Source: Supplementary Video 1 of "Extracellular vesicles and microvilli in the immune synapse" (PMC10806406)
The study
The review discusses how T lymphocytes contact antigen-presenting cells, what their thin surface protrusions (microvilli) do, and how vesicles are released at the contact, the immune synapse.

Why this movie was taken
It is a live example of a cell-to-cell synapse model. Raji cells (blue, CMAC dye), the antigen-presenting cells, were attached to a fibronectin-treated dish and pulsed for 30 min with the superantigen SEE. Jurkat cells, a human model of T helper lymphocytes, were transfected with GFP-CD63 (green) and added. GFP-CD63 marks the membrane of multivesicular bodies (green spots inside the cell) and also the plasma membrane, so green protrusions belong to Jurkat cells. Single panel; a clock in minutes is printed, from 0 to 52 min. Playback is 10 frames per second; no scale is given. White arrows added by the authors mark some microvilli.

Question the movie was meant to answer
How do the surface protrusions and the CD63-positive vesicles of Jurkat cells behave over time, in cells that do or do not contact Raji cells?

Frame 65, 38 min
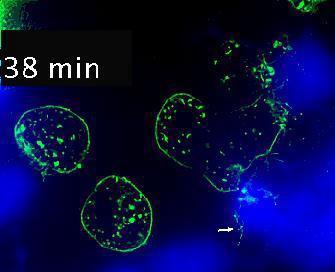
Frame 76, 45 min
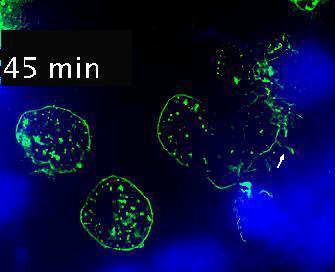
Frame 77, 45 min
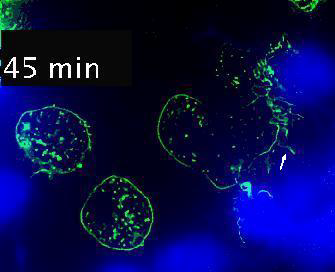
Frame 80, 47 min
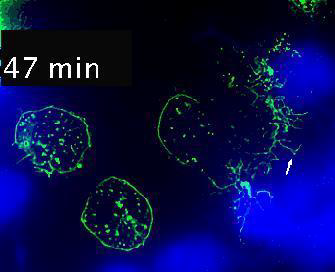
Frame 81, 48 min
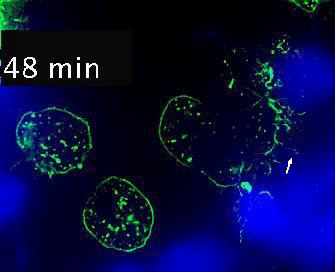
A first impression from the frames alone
An arc of Jurkat CD63 membrane becomes separated on the Raji cell. Seen: a wavy CD63 process leads from the patch across the Raji cell. It shortens and by frame 76 is a smooth isolated arc, still present at frame 83; a faint trace is reported at the end. Established: T cells can leave microvillus-derived particles on partner cells. Inference: the arc may be membrane pinched off as the patch contracts, which would be a transfer route other than multivesicular body fusion. A connection outside the plane is not excluded.

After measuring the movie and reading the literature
Detached-looking T cell membrane arc, separation unproven
In one cell pair, a thin strand of T cell membrane over a partner B cell comes to look like a separate arc for about five minutes, but a neighbouring T cell strand looks just as broken in the same frames, so this movie cannot show whether the arc was pinched off.

First, the limits: this is one arc, at one contact of one Jurkat cell, in one live movie. The tests that would show severing (photobleaching, imaging in depth, separating the cells, a no-SEE control) cannot be run on it.

A T cell reaches over its partner with thin protrusions, and pieces can be left behind. The first reader saw a wavy CD63 strand beside a compact patch shorten into an isolated arc, and proposed pinching off.

The arc exists. In frames 60-73 a process runs from the patch region to x about 280. It is one line at frame 74 and a smooth arc in frames 76-80, with a peak of 144-198 grey levels in 10 of 10 frames, 74-83, over a background of 0. Meanwhile the patch recedes and the link dims from 27-52 to 9-42.

Isolation is less secure. The gap is 11 px at frame 74, 5 px at 78-79 and 9.4 px at 83: it narrows and widens. Weak signal persists in it, though compression may contribute. A neighbouring process that the authors arrow as a microvillus is broken to a similar degree: relative to brightness, the arc's link is weaker in only 3 of 10 frames.

Several measurements go the other way. That microvillus was more continuous before frame 66, so it may be fragmenting itself and is not a sure control. Arc and patch do not move together, although nine steps give little power. The joining test also fails on the cell rim in frames 80-82.

The ending settles nothing: focus changes at frames 84-86, and arc and microvillus vanish together and return faintly.

I judge an attached, partly out-of-plane process most likely (about 58%, inferred), severed membrane possible (about 30%), a strand on the dish less so (about 10%). Cause and mechanism are untested.

I opened all four figures and the legends. The paper describes arrowed microvilli palpating Raji cells here, and separately draws microvillus scission (Figure 3B); I found no report of this arc. The 2016 original was not found in the open collection. Kim et al. 2018 filmed T cells leaving large particles from microvillar tails on superantigen-loaded dendritic cells. If severing were true, only the CD63 marker and the still-engaged synapse would be left as new.

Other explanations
1. Membrane severed and left on the Raji cell (microvillus particle or trogocytosis), about 30%. For: gap of 5-11 px through frames 74-83, the arc does not follow the patch, dimming link, and T cells are known to do this. Against: residual signal in the gap, near end re-approaches the patch, same dimness in 66-69; the cells never separate.
2. Retraction fibre or filopodium on the fibronectin dish under the Raji cell, attached or not, about 10%. For: the plane with thin protrusions is not the equatorial one; coated dish. Against: z is not given and nothing places the arc on glass.
3. The whole arc is a processing artefact, about 2%. Against: 10 of 10 frames at peak 144-198. Clipped green background and compression blocks may still contribute to the gap.

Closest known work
Nearest: PMC6128830 (Kim 2018, opened). T cells leave microvillus-derived particles on APCs; live imaging of T blasts on SEB-loaded dendritic cells shows large particles from elongated microvillar tails; some rod-shaped particles exceed a few micrometres; Jurkat with SEE-Raji was used for electron microscopy. Same: T cell membrane on the partner, superantigen system, route other than multivesicular body fusion. Differs: Vstm5 marker, cells moving. Left as new, if detachment were true: CD63 on the piece and release while the synapse is engaged.
PMC10205730 (opened): trogocytic molting of microvilli with TCR loss; no CD63 arc in the passages read.
PMC7177964 (same group, opened): no match for microvilli, trogocytosis or GFP-CD63.
PMC6682677 (not opened, abstract): same concept. PMC9587459 (not opened): CD63 at a virological synapse.

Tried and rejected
Taking the gap as proof of scission: rejected, the arrowed microvillus shows comparable breaks. Taking that microvillus as a proven attached control: also rejected, it was more continuous before frame 66. Taking the final fading as loss or uptake: rejected, focus changes. Co-movement of arc and patch: no correlation, 9 steps, undecided. Repetition in Video 2: fixed cells. The joining test fails on the cell rim in frames 80-82. No sizes in micrometres, because there is no scale.

